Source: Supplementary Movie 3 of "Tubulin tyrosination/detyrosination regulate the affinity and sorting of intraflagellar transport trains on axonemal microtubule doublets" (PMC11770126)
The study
The authors ask whether tubulin tyrosination and detyrosination play a role in intraflagellar transport (IFT) in cilia of the green alga Chlamydomonas reinhardtii. IFT trains are large motor-driven protein assemblies that carry material between the cell body and the ciliary tip. Part of the work tests whether trains can be studied outside the cilium.

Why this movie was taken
It is a representative run of that assay. Living cells expressing IFT46-mNeonGreen (yellow, an IFT-B train protein) lie in ATP-containing buffer over synthetic microtubules on a coverslip. A micropipette above the field delivers a tiny dose of detergent (1% Igepal CA-630), meant to dissolve the ciliary membrane. Cyan shows Alexa647-labelled microtubules (thin lines, not polarity-marked, so plus and minus ends cannot be told apart) and autofluorescent cell bodies (large round blobs). Single-panel TIRF microscopy, 40 ms per frame; printed clock from -1.520 s to +4.040 s, with zero probably the detergent shot (not stated). Scale bar 20 µm.

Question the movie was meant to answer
What happens to the IFT46 signal around the detergent shot, and how does it behave relative to the microtubules?

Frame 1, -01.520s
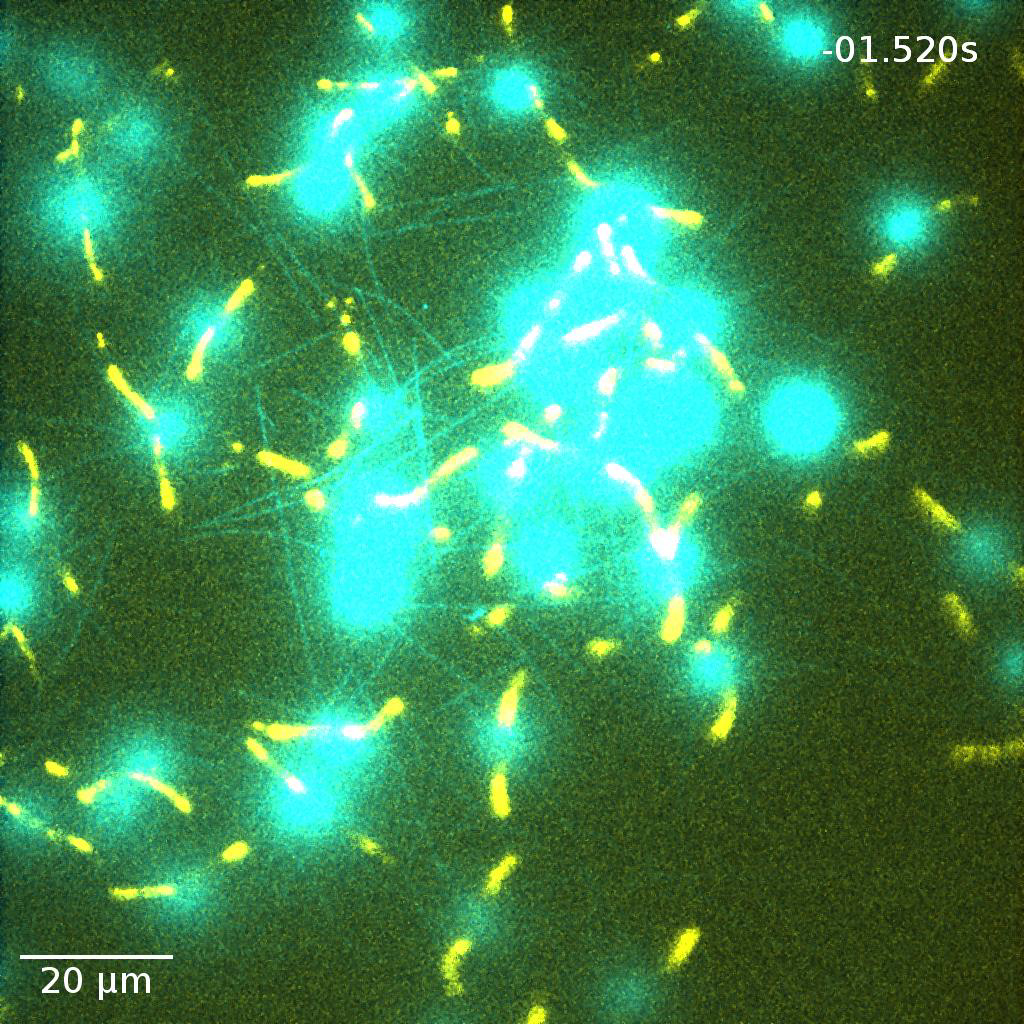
Each Chlamydomonas cell carries two cilia, and IFT46, a subunit of the IFT-B complex, marks the trains that run inside them. From other work, trains assemble at the ciliary base, kinesin-2 carries them to the tip along the B-tubules of the axonemal doublets, and after remodelling dynein-2 returns them along the A-tubules. The ciliary membrane normally confines trains to these tracks. The assay is about to remove that barrier, asking whether released trains, with ATP available, can engage microtubules that lack the doublet's structure and probably much of its tubulin modification.

Here, before the presumed detergent shot, the cilia look intact. IFT46 is concentrated in rods up to roughly 10 µm long, about the length of a Chlamydomonas cilium, and several cell bodies have two rods extending from them. The shorter pieces are probably cilia that only partly lie within the thin TIRF layer. Signal within a rod is mostly too dense to separate individual trains, and one frame cannot show whether they are moving. The synthetic microtubules form a sparse mesh, densest left of the large cell cluster, and carry no obvious IFT46 apart from where cilia lie across them, as expected if trains are still enclosed.

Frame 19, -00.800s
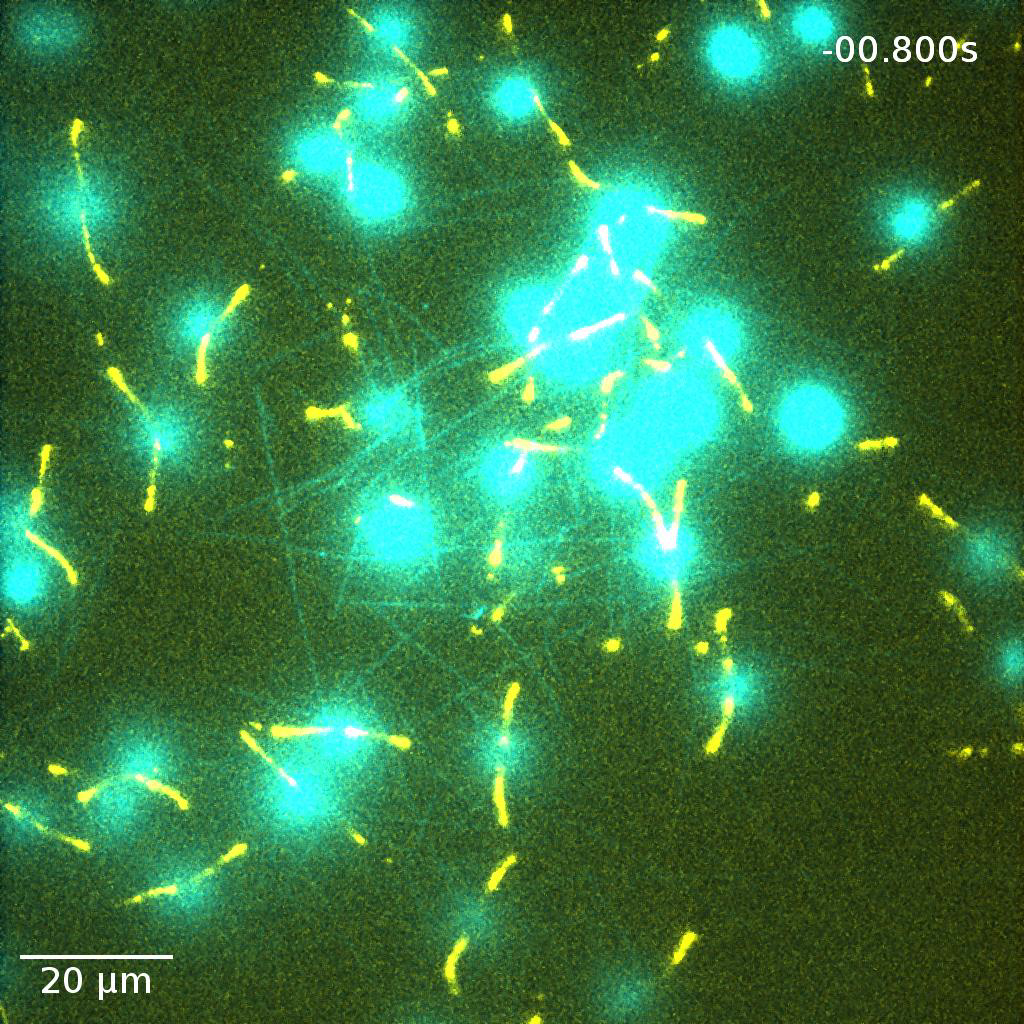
The ciliary membrane still encloses the trains, and intraflagellar transport is running inside it. IFT46 stays confined to rod-like cilia, with no cloud of released protein and no new signal along the synthetic microtubules. In several cilia lying still on the glass, brighter patches of IFT46 travel from the cell-body end to the bright distal tip, as expected of anterograde trains heading for the pool where they are remodelled; weaker signs of return traffic appear in some. By the printed clock the tipward trains move at about 10–12 µm/s, roughly five times the 2.1 µm/s known for anterograde trains (PMC5662288). The clock probably runs compressed, so comparisons within this movie are safer than absolute speeds.

Many cells hold their place with two cilia spread in opposite directions, a posture known from surface adhesion through ciliary membrane glycoproteins. Others shift, and their cilia swing. One cell beside the microtubule mesh leaves its neighbour, covering roughly 7 µm in 0.12 s before disappearing, several times faster than the trains. It is probably swimming or carried by flow; the cells do not all shift together, which argues against uniform drift.

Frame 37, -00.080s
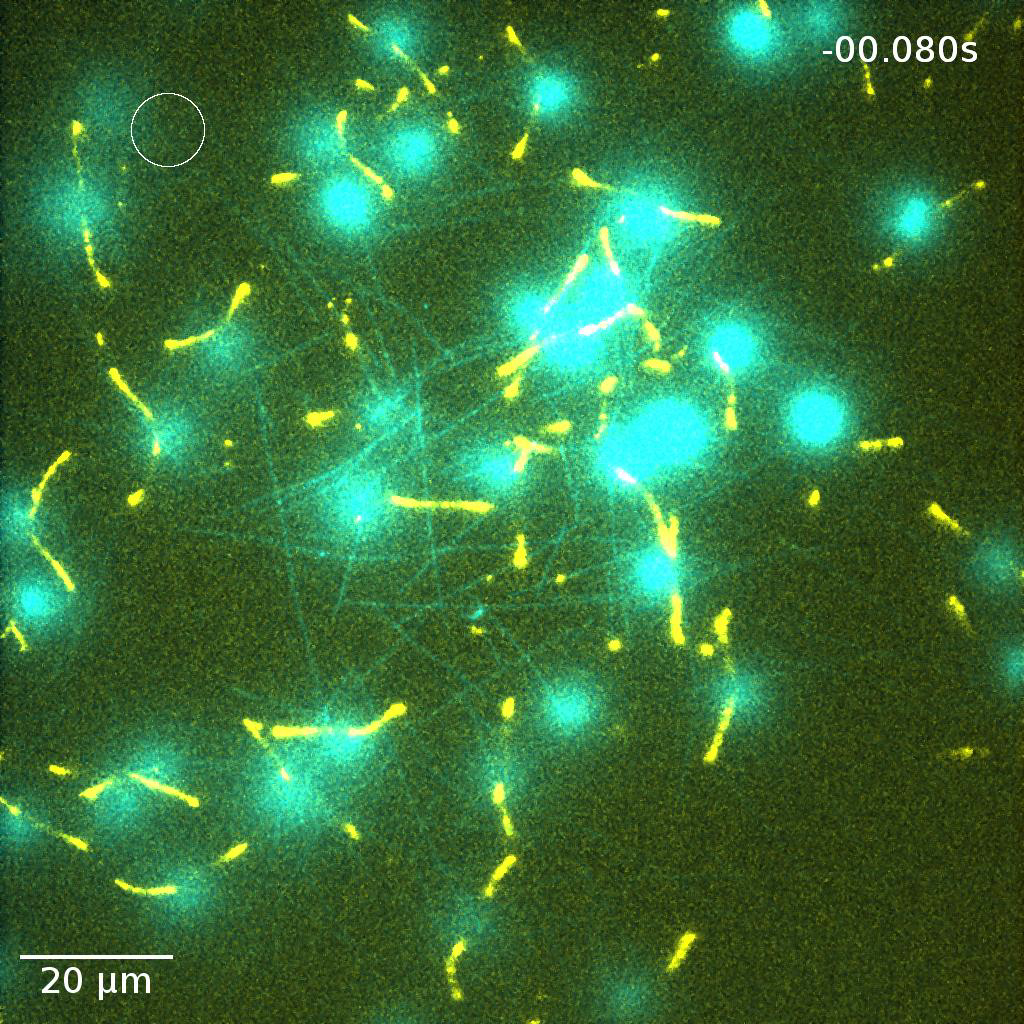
The trains are still enclosed and still moving along their cilia, while the living cells also move. IFT46 remains in cilium-shaped rods, with no cloud or new decoration on the synthetic microtubules, so the ciliary membranes still appear intact. Within the steadiest cilia, IFT46 patches keep travelling toward the tip at the same apparent speed as before, so transport has not yet been disturbed. A circle drawn from -0.200 s probably just flags the detergent shot, as a circle does in a companion movie of this study; nothing beside it responds.

Cells held by both cilia barely move, whereas others are poorly anchored. Beside the mesh, one cell's cilium repeatedly extends along the glass and then retracts from view over its body, which shifts and changes brightness as the cell rocks. Below the mesh, a cell arrives and jerks back and forth, netting about 11 µm in 0.48 s. That suggests ciliary beating working against surface drag. Chlamydomonas beats near 50 Hz, so these frames undersample single strokes. Where a whole rod swings, the cilium itself is moving; that is separate from the trains running inside the stationary ones.

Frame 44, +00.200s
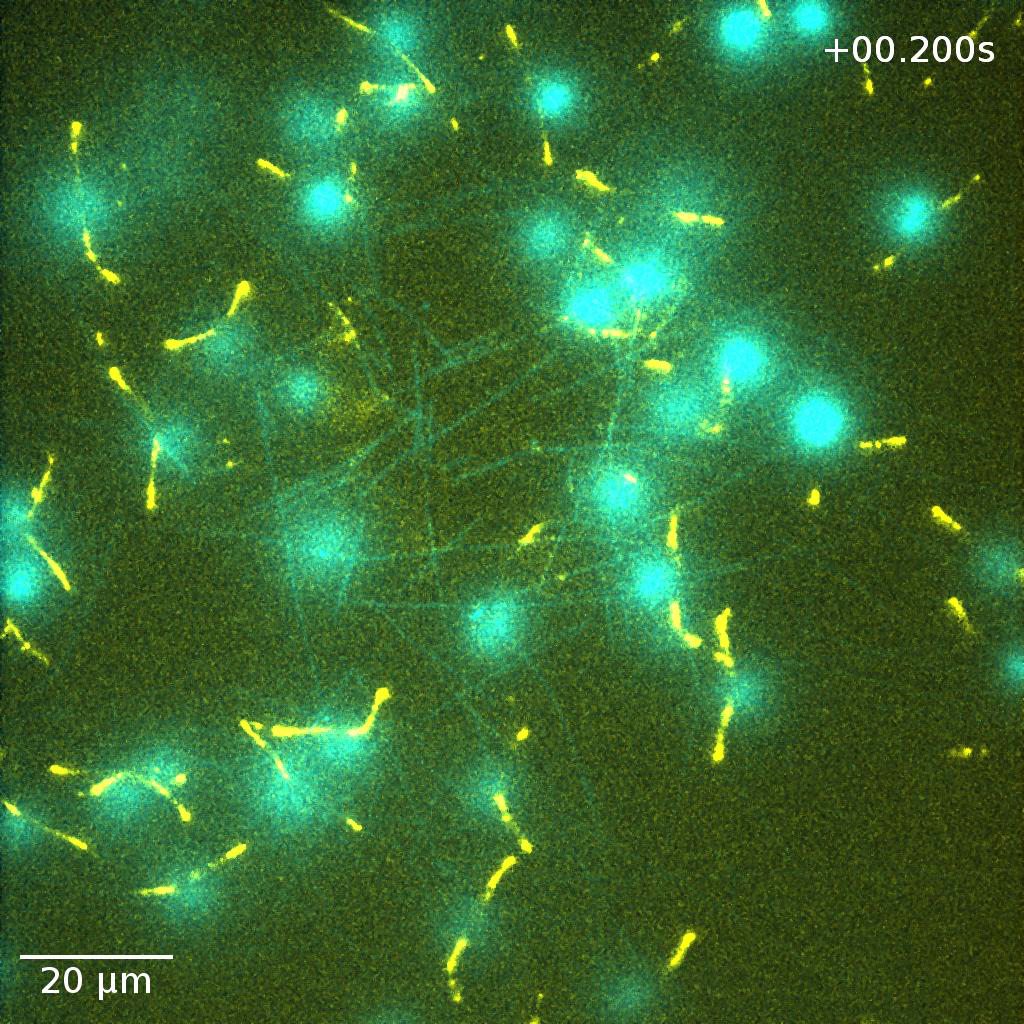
The detergent has now reached the cells, and the ciliary membranes nearest the pipette outlet are probably dissolving. Until +0.120 s the cilia keep their rod shape. At +0.160 s IFT46 spreads into grainy, diffuse patches where cilia had been, beside and below the large cluster, and by +0.200 s another cloud lies left of the mesh while most central rods are gone. Defocus alone would not readily give such patches, so trains or their subunits are probably escaping, although flow may also have lifted some cilia out of the TIRF layer.

Around the mesh, cells are pushed outward in several directions, some by about 10 µm within 0.08 s, as expected from a jet spreading over glass. Peripheral cilia stay intact, and the microtubules remain attached. Clear IFT46 decoration of them is not yet established.

The response starts roughly 55 µm from the circle that flagged the shot, which places the detergent outlet over the mesh itself.

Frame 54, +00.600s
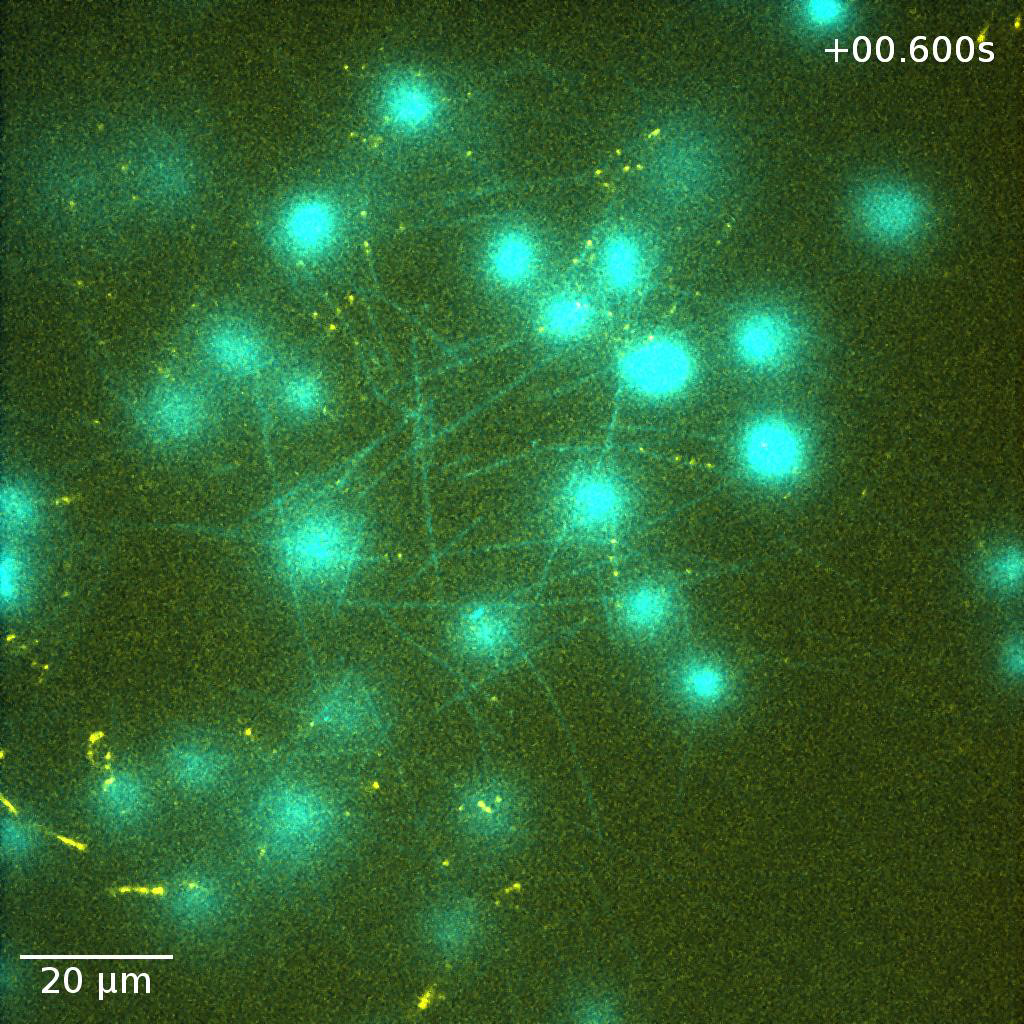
The ciliary membranes are failing across most of the field, and the released trains immediately begin to land on and travel along the synthetic microtubules. IFT46 breaks into discrete puncta, probably whole trains or train fragments, since single subunits would dilute too fast to see. The loss spreads outward: central cilia go first, the upper and side cilia by about +0.5 s, and a few rods survive at the lower left. That is roughly 70 µm in 0.4 s, so the jet probably carries the detergent. Individual cilia change from rod to dots within about 0.1–0.2 s.

At +0.240 s faint IFT46 briefly traces several central microtubules. On a near-horizontal filament at the mesh's right edge, a punctum then moves steadily outward, covering about 6 µm by +0.600 s, and a neighbouring filament carries a short row of puncta the same way. Farther right, two puncta descend one faint, steep filament in succession. The apparent speed, about 11–15 µm/s by the printed clock, resembles that of the trains seen inside intact cilia. Straight, steady movement along filaments points to motors, although residual flow could still contribute this early.

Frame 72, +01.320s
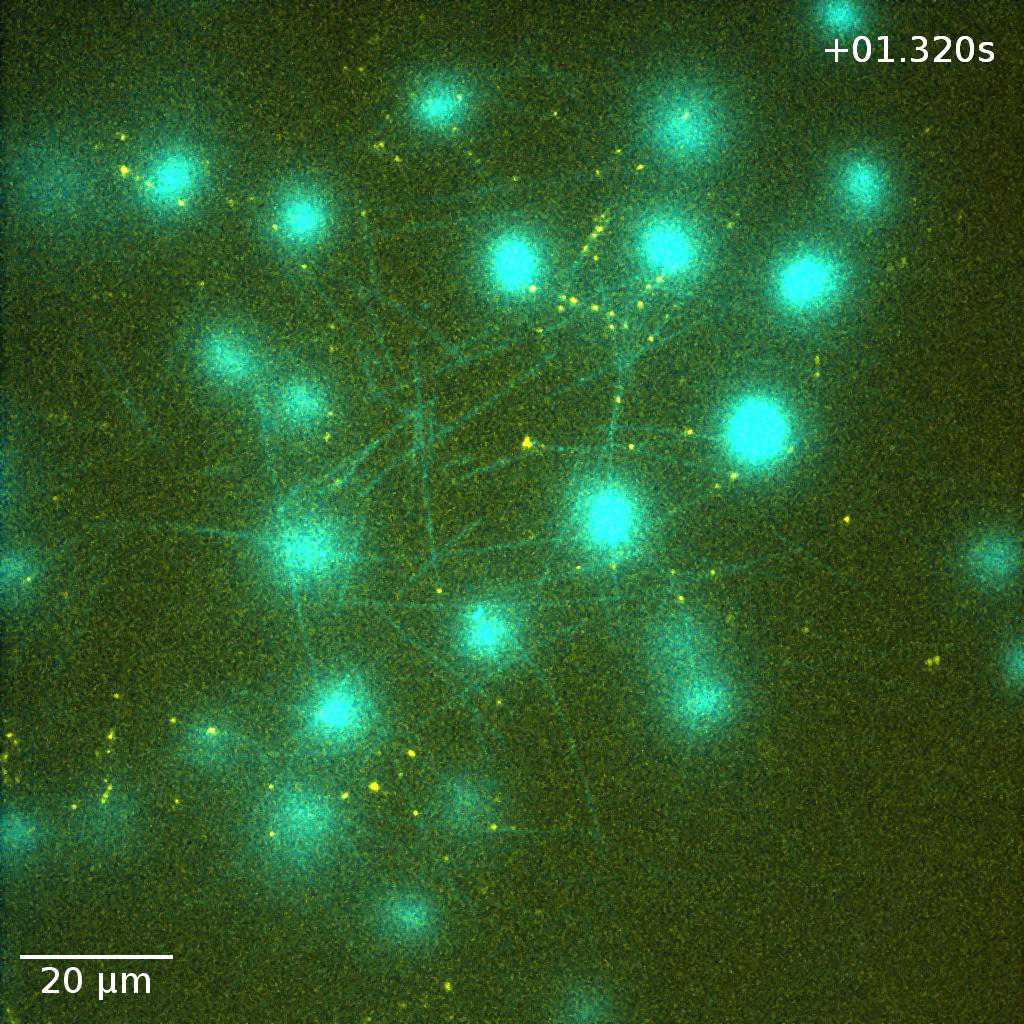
Free trains are now running along synthetic microtubules in many parts of the field. The last lower-left rods break into puncta by +0.720 s, and dozens of IFT46 puncta then travel in straight lines along filaments at a steady pace, most near 12 µm/s by the printed clock, about the apparent speed of trains inside the intact cilia. Near the lower-left cells one covers about 4 µm from +0.960 to +1.320 s. A faster one leaves the cluster of puncta above the mesh and runs about 7 µm down a steep microtubule from +1.040 s. Runs in different directions at once, each following a filament, are hard to explain by flow and fit ATP-driven motors carried by the trains.

Other trains stop after travelling. The punctum held from about +0.720 s on a diagonal filament left of the brightest cell's lower edge sits where a second microtubule crosses it, and another train runs up to it. Two puncta reach the far end of a faint filament right of the mesh and stay there. Cell bodies stay intact but keep shifting, and one large cell fades from the TIRF layer by +1.080 s, probably lifting off.

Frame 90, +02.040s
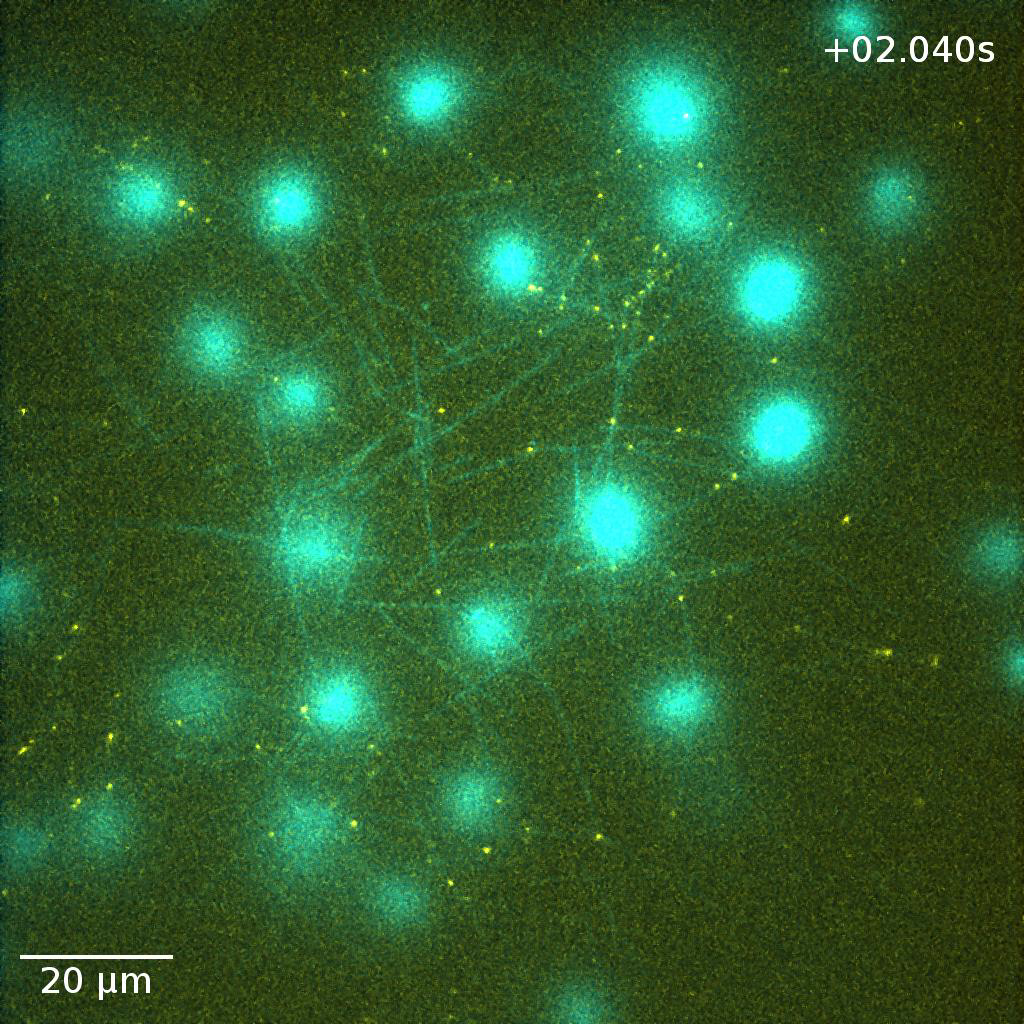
Transport on the synthetic microtubules is at its height, while some trains end their runs and stay held. The train on the steep microtubule above the central bright cell finishes a continuous run of about 9 µm and stops by +1.440 s where a near-horizontal filament crosses. A second train moves about 4 µm along that near-horizontal filament and also stops. Below the mesh, trains run 7–8 µm along two filaments at about 13 µm/s by the printed clock, and near the lower-left cells one halts at its filament's end at +1.640 s. Steady speed followed by abrupt arrest suggests motor-driven travel ending at obstacles or where the track runs out.

As one upper cell withdraws, several puncta in turn move along the row beside it, all away from the cell. They are probably trains still driven along its exposed axoneme, though a microtubule beneath could carry them. The punctum at the diagonal filament's crossing has kept its place for about 1.3 s. The equally fixed one right of the mesh, seemingly on bare glass, lies at a faint microtubule's end, so it need not be stuck to glass. Elsewhere particles drift away, and the clump left of the central cell breaks into a few puncta.

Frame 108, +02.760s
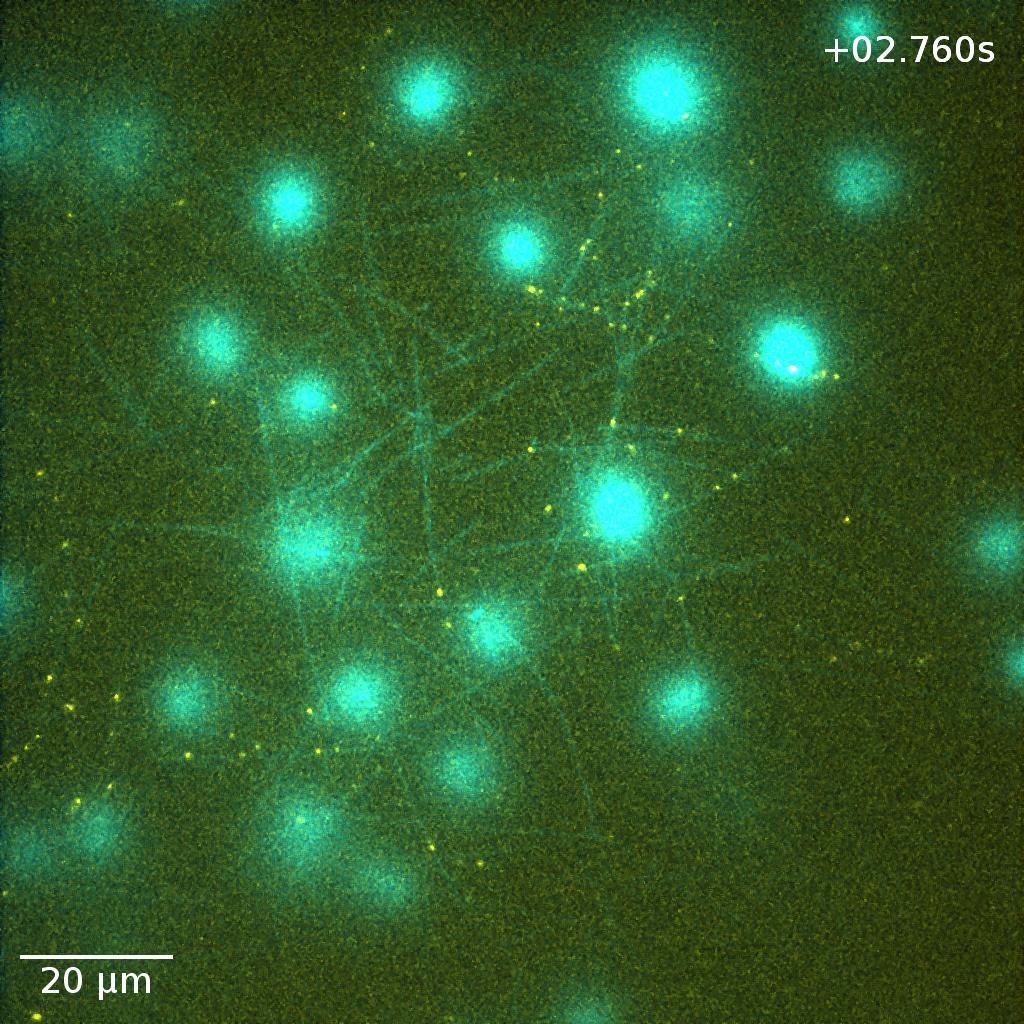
Trains continue to run along the synthetic microtubules beside others that have stopped. On a long near-horizontal filament below the central bright cell, one train covers about 12 µm in this interval without a pause, at 17–18 µm/s by the printed clock; among the lower-left cells another moves about 6 µm along its filament at 13 µm/s. Such processive travel long after the shot, on separate tracks, is better explained by motors than by residual jet flow. Because microtubule polarity is unmarked, neither movement can be assigned to kinesin-2 or dynein-2.

The train at the diagonal filament's crossing has held for about 2 s, and several above the central bright cell stay within about 0.3 µm. Arrival followed by a long stay suggests motors that remain bound but can no longer advance.

Of the two bright cells at the mesh's right, one fades from the TIRF layer by about +2.160 s, while the other jerks several micrometres between frames. A row of puncta roughly 6 µm long appears there and settles along a synthetic microtubule, so the cell's exposed cilium has probably handed its trains to that track. Among the upper cells, the punctate row loses its far end, by detachment or lifting.

